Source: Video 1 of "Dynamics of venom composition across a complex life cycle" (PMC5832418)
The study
The authors ask which toxins and toxin-producing cells Nematostella has at each stage of its life cycle, from egg to swimming planula larva to adult polyp. They measure toxin RNA and protein, make transgenic reporter animals, and watch encounters with other animals.

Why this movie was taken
It is a behavioural test of the planula, a mobile stage that does not feed. The opening title card says that 4-day-old Nematostella planulae were incubated with nauplii (larvae) of the brine shrimp Artemia; the text gives the species as Artemia salina. The paper describes planulae as roughly spherical, about 250 µm across, and the nauplii as larger than the planulae. The assay in the text used 8 Artemia and reports observations up to 90 min, with a separate control without planulae. The view is a single greyscale field with no fluorescent marker described. The first and last frames show no clock or scale bar, and the frame interval and total time filmed are not stated.

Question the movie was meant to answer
What happens to the nauplii and the planulae when they are kept together?

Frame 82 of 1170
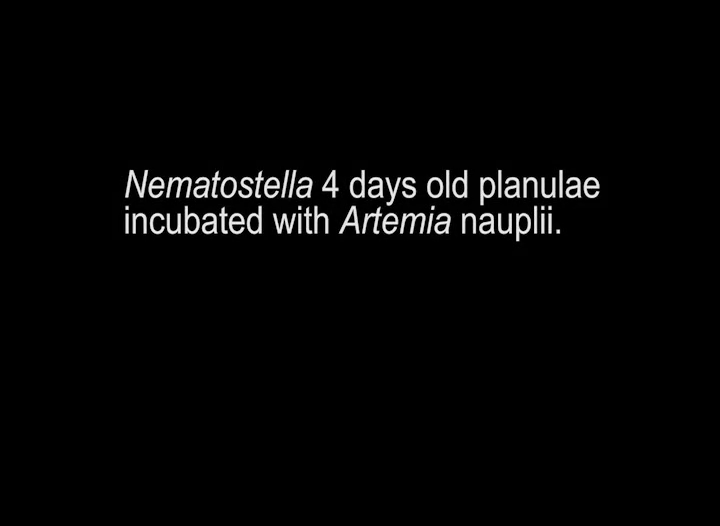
The system is an encounter between two larvae: the four-day-old planula of *Nematostella* and the nauplius of the brine shrimp *Artemia*. The planula is a ciliated, two-layered larva about 250 µm across that swims by ciliary beating and does not feed, living on maternal yolk. From other work, its ectoderm already carries nematocytes, whose capsules can fire a venom-loaded tubule within milliseconds of suitable mechanical and chemical stimulation, and gland cells that can secrete toxins. The nauplius is larger, wears a thin cuticle and rows itself with jerky strokes of its antennae, so its movement is a simple readout of neuromuscular health.

Because the planula does not feed, any harm it does to a nauplius would more likely serve defence than prey capture. The test is whether contact, or toxin released into the shared water, impairs the nauplii, and whether the planulae survive. Slowing, twitching or paralysis would fit envenomation, although exhaustion or poor conditions could look similar, hence the separate control without planulae.

Only the title card is visible so far, naming the two animals and the planula's age. It shows no larvae, so their starting health, swimming and contacts cannot yet be judged.

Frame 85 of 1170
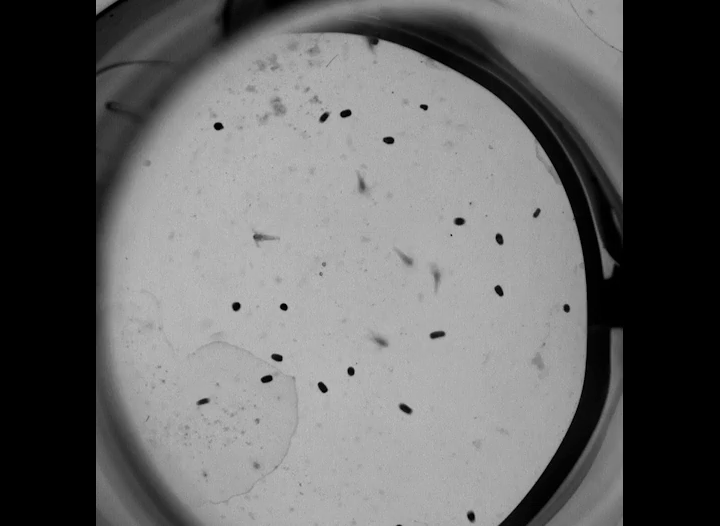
The two larval types now share one dish, and the nauplii and planulae are still apart, so this is the starting arrangement before any visible stinging contact. I read the roughly twenty compact, opaque ovals as planulae: their dense, probably yolk-rich tissue blocks the light, and many are elongated rather than spherical, as fits a swimming larva with a long axis. The five longer, paler, tapering bodies are probably nauplii, with a thin, translucent trunk behind a broader front end. One shows side projections there that fit its swimming antennae. Fewer are visible than the eight in the text, so others may lie outside the view.

No nauplius clearly touches a planula. Neither larva changes position once the dish appears, but these few frames may be repeats during the title transition, so the stillness is no evidence of paralysis. The nauplii's soft outlines could reflect limb motion or lying out of focus.

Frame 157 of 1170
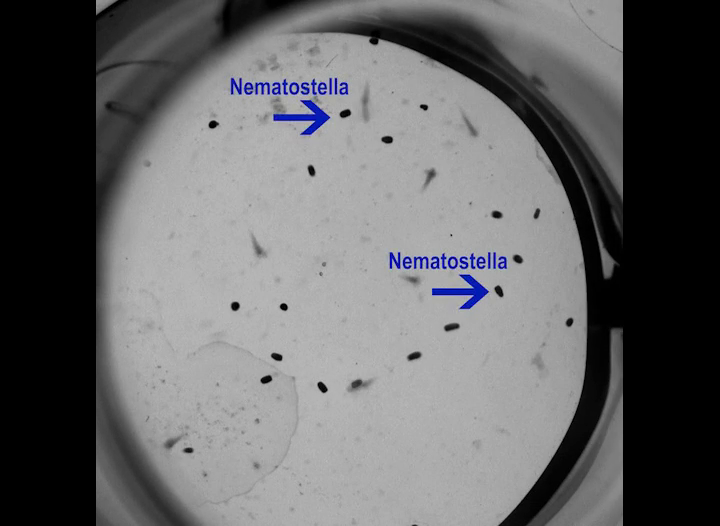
The nauplii are swimming vigorously, so their neuromuscular system still works at this early stage. Most cross several to many of their own body lengths, while about half of the planulae glide far more slowly and the rest stay put, as expected for antennal rowing versus ciliary gliding. One nauplius mainly pivots in place, but it still turns actively. Eight nauplii are in view together for a moment, matching the number in the text, and every one of them moves, so none is paralysed at this stage.

The labels confirm that the opaque ovals are planulae. Several glide along gentle curves, while others barely move and may be resting, or spinning on their axis, which this view would not show.

The paths now cross. Nauplii overlap planulae several times, and one near the dish's far side separates and swims on to the rim. Another reaches and overlaps a planula as the interval ends. Overlap in projection does not prove touch, and no sting is visible. If contact occurred, it caused no immediate paralysis in the nauplius that swam on. The complete stillness at the end is a held frame for labelling.

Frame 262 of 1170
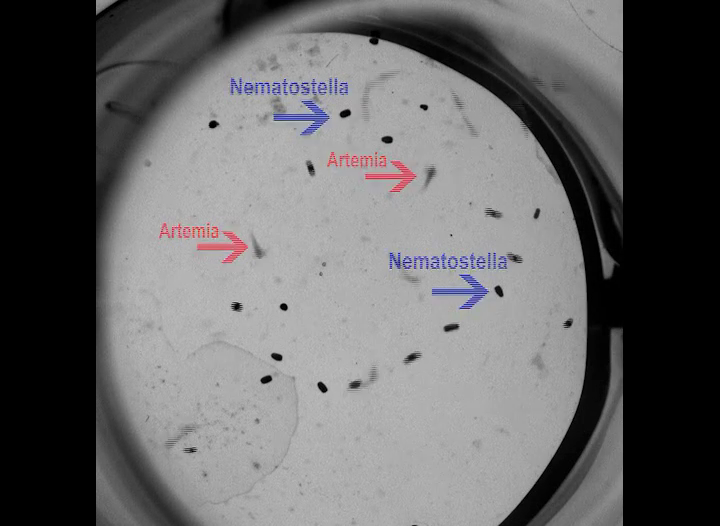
The nauplii have not been shown doing anything new in this interval, so it neither supports nor weakens paralysis. Nearly all of it is a held frame for labelling, in which every animal is frozen, and the new labels confirm that the paler, tapering bodies are *Artemia*.

As the hold ends, two moments are blended into one picture, so doubled outlines mean displacement, not a change in body shape. The second outline of each swimmer lies back on the path it had already swum: playback resumes slightly before the hold. The nauplius that overlapped a planula therefore reappears beside it, on its approach. That is not a retreat, and the response of either animal to the possible contact is still unseen.

The offset between the two outlines still compares the animals. Several nauplii differ by up to about a body length while planulae differ by only a fraction of theirs or not at all, again fitting antennal rowing against slower ciliary gliding. The two labelled nauplii barely shift, but one short step cannot tell a pause between strokes from impairment.

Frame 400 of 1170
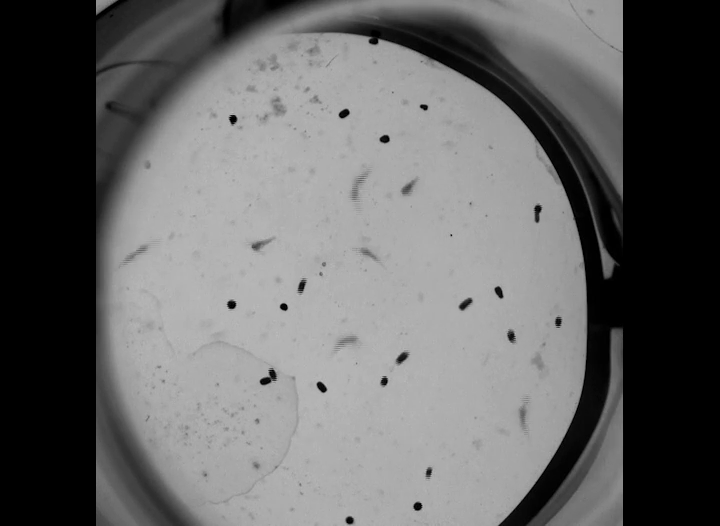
The nauplii remain motile, and about five mostly turn or circle within a few body lengths while others range farther. The two labelled nauplii repeatedly reorient almost on the spot, so their brief stillness was a pause, not paralysis. Turning in place needs working, uneven limb strokes. It could be an early loss of coordination from venom, but one nauplius already pivoted at the start, so ordinary circling is as plausible.

The encounter cut off by the labels now plays out. The nauplius again comes onto the planula, overlaps it and swims off; the planula turns and keeps moving. The same nauplius then loops round, meets this planula again, overlaps a second, nearly stationary planula more than once, and still swims. Another nauplius comes against a planula elsewhere and leaves. None is held or stopped, which argues against instant capture even after repeated meetings, though touch is not proved and a delayed effect remains possible.

Several planulae glide smoothly, one along a nearly complete circle, consistent with steady ciliary beating. Two pairs of planulae meet by the end, with no visible reaction. As many as seven nauplii are in view at once; the eighth is probably beyond the rim.

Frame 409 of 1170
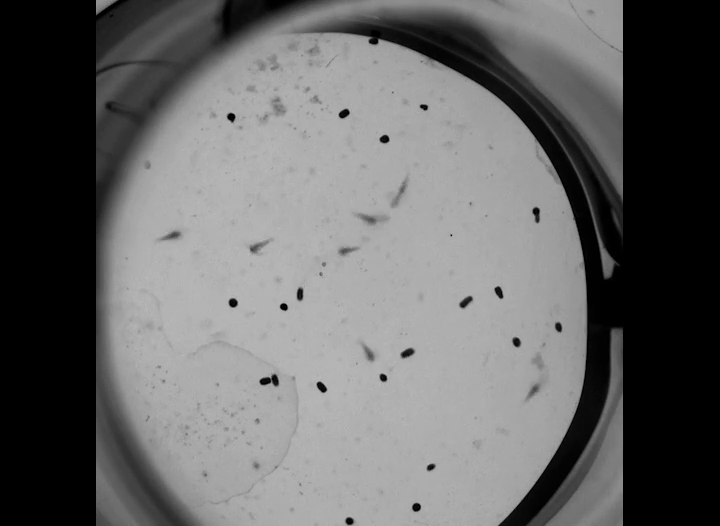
The nauplii keep full control of their swimming over this short interval, with no sign yet of envenomation. The one nearest the dish wall moves about a body length inward on an almost straight path, which needs balanced strokes from both sides. Three in the central area swing round through large angles, probably by rowing harder on one side. One nauplius only shifts and reorients slightly, continuing its earlier turning in place. Straight runs and tight turns in the same group look more like normal steering than spreading loss of coordination, though this is too brief to exclude a slow toxin.

One turning nauplius ends within about a body length of two planulae, but does not touch either, so no sting is tested here. Several planulae glide a fraction of their length, in keeping with ciliary propulsion, and others stay put. The two pairs that met remain together, one with its members side by side and still shifting slightly, so contact between planulae causes no visible harm.

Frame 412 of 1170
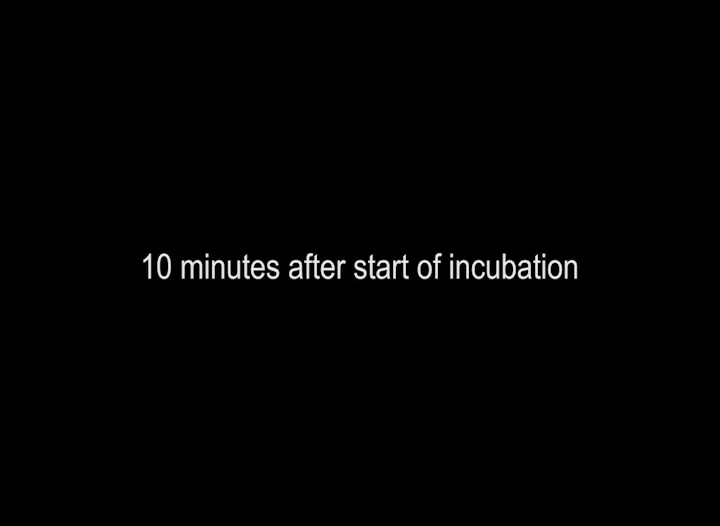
The nauplii are still swimming when this first sequence ends, so the earliest encounters have produced no visible paralysis. In the last fading view several shift or turn, and one central nauplius closes on a planula until their outlines meet. The cut comes before any response, so this possible contact cannot show whether nematocytes fired. The planulae barely move in this short step.

The card places what follows 10 minutes after the start of incubation, so the gap matters more than the few frames shown. A nematocyst fires in milliseconds, but paralysis may build over minutes as a small dose spreads through the nauplius or as stings accumulate from repeated contacts. Toxin secreted by gland cells would also have time to be stirred through the water by the swimming nauplii. Those routes are guesses, and contacts during the gap are unseen. The card shows no animals, so their condition at 10 minutes is still unknown.

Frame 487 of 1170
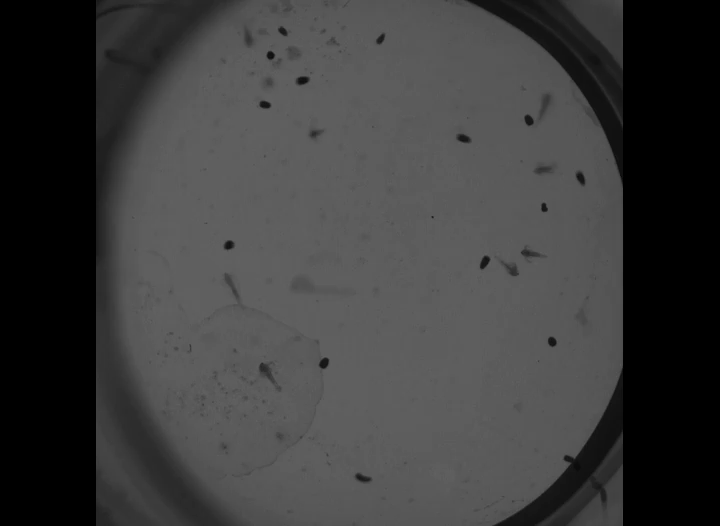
At 10 minutes the nauplii and planulae share the dish as separate, intact bodies, so no nauplius has visibly been captured or broken down. The view gives only one clear posture per animal, so it cannot show whether the nauplii are paralysed.

Eight nauplii can be made out, matching the number in the assay. They are dispersed and point in different directions. One in the pair toward the dish wall holds its appendages out from the body, but a rowing animal or a paralysed one could hold that pose. The soft outlines of others could come from limb motion or poor focus.

The planulae remain dense and compact, with no sign of damage. One is long and curved; a single view cannot say whether it is bending actively. One lies within about a body length of a nauplius by the wall, and another close to the tail of a paired nauplius. None is clearly attached, so any venom injected earlier came from contacts that have since ended. Resumed motion will be the real test.

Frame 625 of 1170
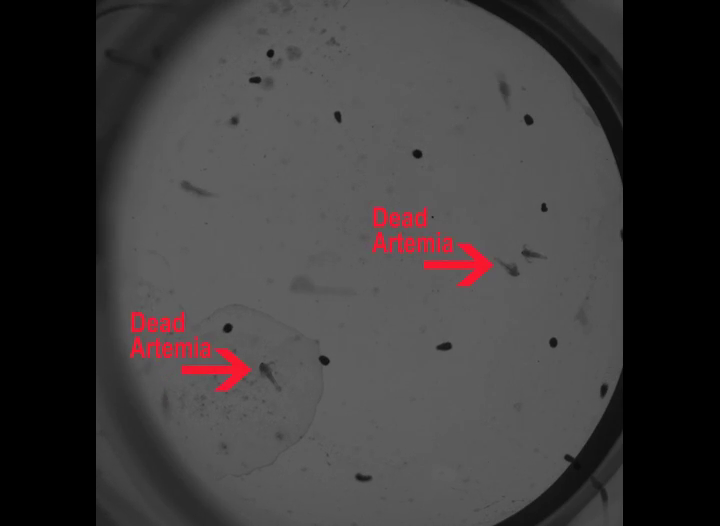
By 10 minutes, some nauplii have lost neuromuscular function while others have not. The authors point to two as dead. Both keep the same position and pose throughout, as does the neighbour of one, whose outstretched appendages never beat, so three of the eight look immobilised. Stillness alone cannot separate death from paralysis.

The other five still swim or turn, so the stillness is real and not a held frame. This all-or-none split fits doses delivered one animal at a time, by stings or by toxin released close to a planula, better than toxin spread evenly through the water. From other work, *Nematostella*'s arthropod-lethal neurotoxin Nv1 is made in ectodermal gland cells and, in adults, is released into the water (PMC10936874), so a local secreted dose is a real alternative to a sting. Differing sensitivity or prior health could also explain the split. The disabling contacts were not filmed. Two swimming nauplii come against planulae early here and move on, so brief contact is not always disabling.

The planula beside the immobile pair simply glides away, fitting defence by a non-feeding larva. Several others keep gliding, apparently unharmed. The curved planula stays in place and turns by only a few degrees, perhaps from weak ciliary beating or from passing currents.

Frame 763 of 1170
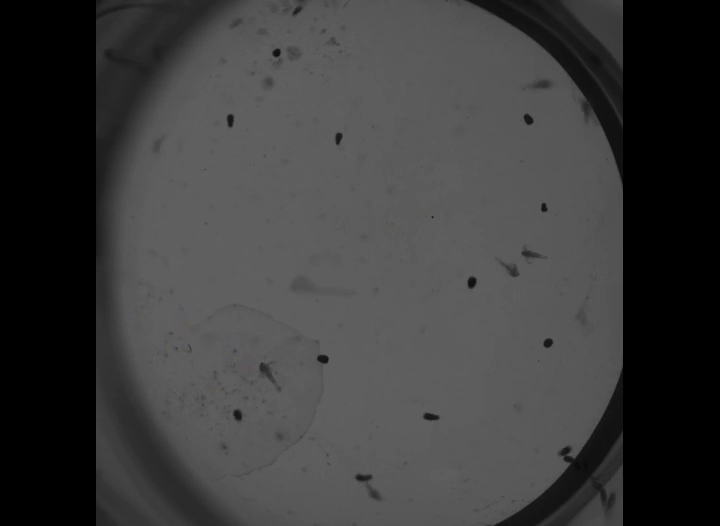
The split among the nauplii persists: the same three stay motionless with their limbs in fixed poses, and no additional animal stops. None of the three twitches or recovers, as expected of death or deep paralysis, which stillness alone still cannot separate. Five others swim, so no spreading loss of movement, as a toxin building up in the water might cause, appears over this interval.

One swimming nauplius passes close to the immobile one that lies alone, skims past a stationary planula, then travels to the curved planula and ends overlapping it. The sequence stops there, so any sting or its effect remains unseen. A nauplius near the far wall mostly turns within a few body lengths; that could be early impairment or ordinary circling.

Planulae keep gliding, two following the dish wall in turn. One comes within about a nauplius length of the lone immobile nauplius and then loops slowly at one to two nauplius lengths from it, without touching or settling. Another arcs toward the immobile pair but has not reached it. Proximity without attachment again fits defence better than feeding, though the loops alone do not show that the planula senses the nauplius.

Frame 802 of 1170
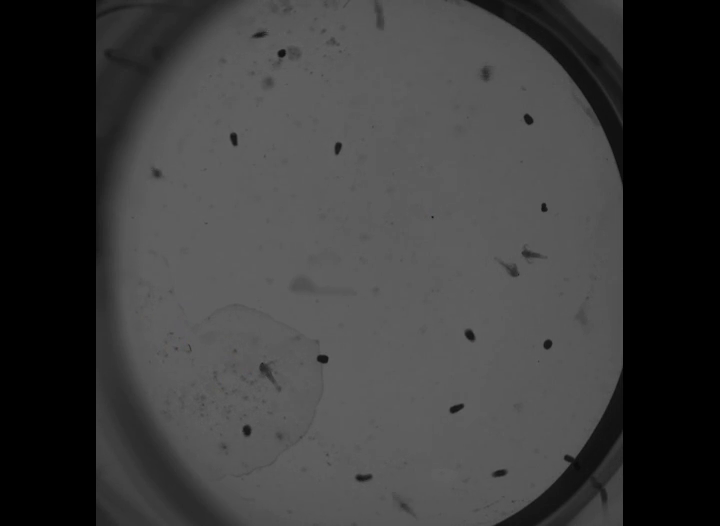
The nauplius that overlapped the curved, nearly stationary planula swims off at once and leaves the view, so that encounter caused neither capture nor immediate paralysis. A nauplius, possibly the same one, reappears nearby at the end. If the planula touched it, few or no nematocytes may have fired, too little venom may have entered, or the effect may be delayed. The curved planula stays in place but has turned slightly further, so it is probably alive yet not swimming.

The three immobile nauplii still do not move, while the others stay active. One turns along the far wall, another enters the view, and a third reorients while shifting only about a body length. That last one's limited travel could be ordinary turning or early weakness.

The planula that was arcing toward the immobile pair instead curves away without reaching it, travelling several of its own lengths. Another still loops within about two nauplius lengths of the lone immobile nauplius but does not settle on it. Steady gliding and curved paths suggest intact ciliary propulsion, and passing by immobilised animals again fits a non-feeding larva, though these paths do not show that planulae detect them.

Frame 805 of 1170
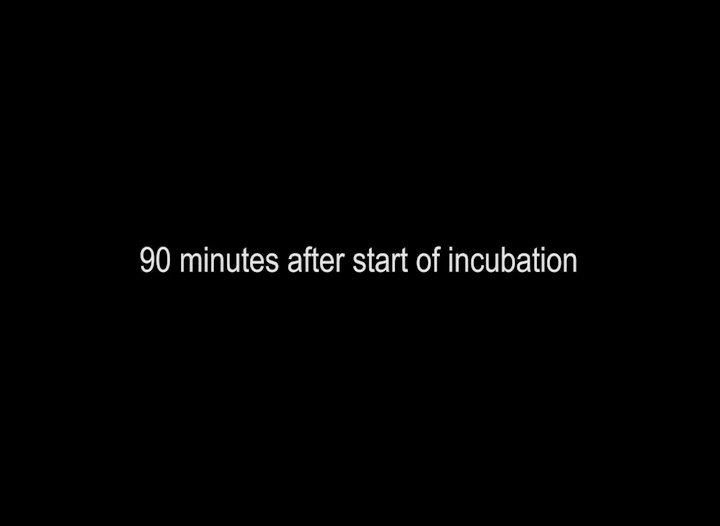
The 10-minute sequence closes with three nauplii immobile and others still swimming, so some but not all have lost neuromuscular function. The next card moves to 90 minutes after the start of incubation and shows no animals, so their later state is still unknown.

The unseen 80 minutes can test both the mechanism and whether the effect is reversible. If separate stings disable nauplii, casualties should rise as chance contacts accumulate, and an animal that swam away from a planula at 10 minutes could still succumb to a later or slow-acting dose. Secreted toxin building up in the water would more likely weaken all the swimmers together, but both routes could end with every nauplius still, so the final count alone may not separate them. Recovery of the three would point to reversible paralysis, whereas lasting stillness would fit death better. Since nauplii could also decline from confinement, the control without planulae matters more at this later time. Planulae that still glide would show that they survive the encounter.

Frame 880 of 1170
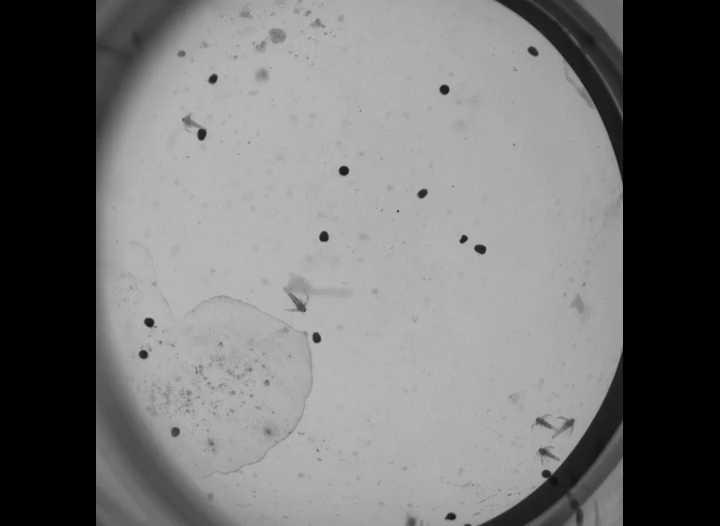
At 90 minutes the nauplii are still intact bodies among compact planulae, so the planulae have not visibly eaten or broken them down, as expected of a larva that does not feed. Five nauplii are clear: three clustered near the dish wall, one in the centre and one toward the far side. The rest of the eight may lie outside the view or be hidden.

Several nauplii hold their antennae out from the body with crisp outlines. Limbs that have stopped beating would look like this, but a single view cannot separate paralysis or death from a pause between strokes. None lies where the three immobile nauplii lay at 10 minutes. Those three were therefore carried off by currents or handling of the dish, or moved again themselves, and the still animals seen now cannot be matched to them.

The far-side nauplius has its tail end against a planula. This could be a sting, a chance collision or mere overlap. The roughly seventeen planulae show no obvious damage but are rounder: their length is now about 1.3 times their width, against about 1.5 to 1.6 at 10 minutes, with no loss of outline area. That fits contraction or a change of state better than simply seeing them end-on. Their survival needs movement to confirm it.

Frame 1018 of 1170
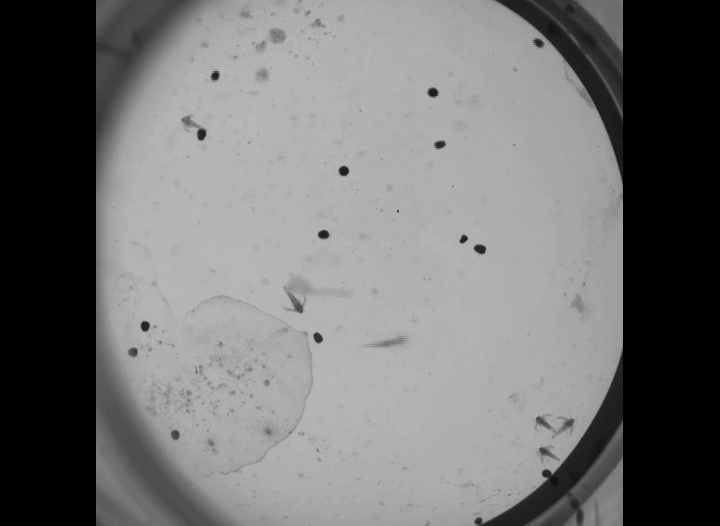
By 90 minutes most of the visible nauplii have stopped swimming: five stay in place, up from three at 10 minutes. A sixth, probably the blurred body entering at the edge earlier, still rows through wide turns. The far-side nauplius briefly raises and lowers one front limb while the planula at its tail stays still and nothing else swims close by. That is probably its own twitch, so this animal looks paralysed and not dead. The central nauplius swings by about 12 degrees with its limbs held, just as the swimmer passes close, so it was probably pushed by the water.

More casualties beside a strong swimmer fit doses reaching one animal at a time, by sting or by toxin released nearby, better than uniform poisoning of the water, but unequal sensitivity or confinement could contribute.

The swimmer overlaps a planula near the centre and leaves without stopping. That planula ends turned, so they probably touched, but any sting was not immediately disabling.

The far-side nauplius and planula stay together throughout. Fired tubules could tether them, or the planula could simply be resting there. A few planulae still glide or circle on working cilia, but most now stay put: about a fifth travel, against about half earlier, although the swimming nauplius is about as fast as before.

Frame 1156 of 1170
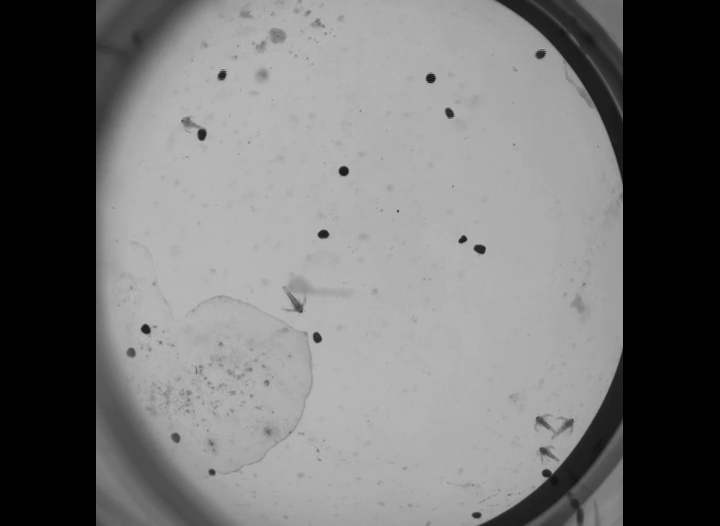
The 90-minute outcome holds as the movie nears its end: five nauplii have lost swimming, while one still rows strongly. The swimmer comes right beside a small, stationary planula, its tail end almost reaching it as it turns, and swims on. It then loops back past the central immobile nauplius and the planula beside it, and leaves the view. Its nerves and muscles therefore still work in water shared with planulae for 90 minutes, which again favours uneven dosing over uniform poisoning. Differing sensitivity remains possible, and two of the eight nauplii are unaccounted for.

The far-side nauplius shifts a front limb slightly again, which adds to the case for weak twitching. Later its body and the planula at its tail turn slightly at the same time, while another planula circles past about one nauplius length away. Turning together could mean that the two are joined, but a passing current could move both.

Some planulae remain mobile: one circles near that nauplius, another turns in a small loop and a third glides a few of its own lengths. None visibly feeds, which fits defence. Most others stay still, so their health cannot be judged. No disabling sting was filmed, so the control without planulae must carry the causal claim.

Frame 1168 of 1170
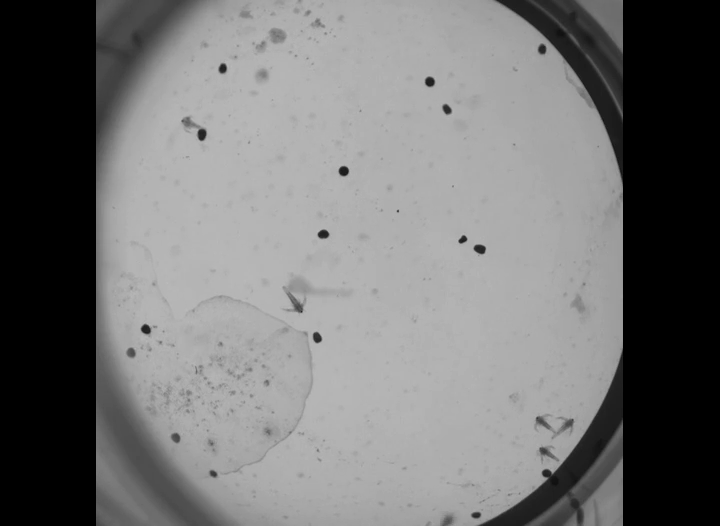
The final moments leave the 90-minute outcome unchanged: five nauplii stay in place with their limbs in fixed poses, and at least four planulae still swim. The far-side nauplius beside its planula does not move its limb again in this short stretch, so its earlier twitches were occasional. They still suggest deep paralysis in that animal; for the other four, death and paralysis both remain possible.

Each moving planula advances smoothly by less than its own length. Two approach each other from opposite directions while neighbours stay put, so their own cilia, not a shared current, must drive them. A blurred body enters at the dish's edge at the end, probably the swimming nauplius returning, which would mean its limbs still work.

The movie thus shows all nauplii moving at first, three immobile at 10 minutes and five at 90, though none was filmed as it stopped. Many planulae stay intact and some active. That fits defensive envenomation by a non-feeding larva, by stings or by toxin released close to the nauplius, but neither nematocyst discharge nor toxin release was seen.

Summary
A four-day-old *Nematostella* planula swims by cilia, does not feed, and from other work carries nematocytes and toxin-secreting gland cells. *Artemia* nauplii row with their antennae, so swimming reports nerve and muscle function. Early in incubation (exact time not given), all eight nauplii swam or turned, and several met planulae, one repeatedly, and left without visible capture or paralysis. By 10 minutes, three held fixed poses, two labelled dead by the authors, while five still swam. By 90 minutes, five no longer swam and one rowed strongly; two were unaccounted for. One of the five still moved a front limb now and then, so it looks paralysed and not dead. Planulae stayed intact and none visibly fed, but at 90 minutes they were rounder and fewer travelled. This pattern fits defensive envenomation with uneven doses, by stings or by toxin released close to a nauplius, more than uniform poisoning of the water, although unequal sensitivity could also give a mixed outcome. The gland-cell route matters because the arthropod-lethal neurotoxin Nv1 is made in ectodermal gland cells and released into the water by adults (PMC10936874).

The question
The movie answers partly. Kept with planulae, more nauplii are immobile at each later time: none in frames 85–412, three in frames 487–802 (10 minutes), and five in frames 880–1168 (90 minutes). The five cannot be matched to the earlier three, whose resting places are empty by 90 minutes. Many planulae remain intact and several move at each time, so at least these survive; motionless ones cannot be judged. Death rests on the authors' labels in frame 625, because stillness could also be deep paralysis. The movie does not show the cause: no disabling contact, nematocyst discharge or toxin release was filmed, and the intervals between sequences are missing. The control without planulae, not shown here, is needed to exclude decline from confinement.

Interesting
1. Several nauplii overlapped planulae and swam on, one after meeting two planulae repeatedly. Many contacts may not trigger discharge, or the dose may act slowly. I am moderately sure of the observation; touch is probable where the planula turned. High-speed side-view imaging, following each nauplius and counting tubules in its cuticle, would test this.

2. One nauplius that could no longer swim kept its tail end against a planula throughout the 90-minute sequence, and the two once turned slightly together. Fired tubules may tether them, or a resting planula may simply lie there and share the same current. The lasting association is clear; tethering is a guess. Gentle flow, then electron microscopy of the junction, could distinguish these.

3. Planulae are rounder and less active at 90 minutes. Their length falls from about 1.6 to 1.3 times their width without loss of outline area, and about a fifth travel, against about half before, while the swimming nauplius is about as fast as before. They may have contracted after contact or discharge, or responded to handling or light. The change is measured; its cause is open. Tracking shape and speed with and without nauplii, alongside counts of undischarged capsules, would show whether defence has a cost.

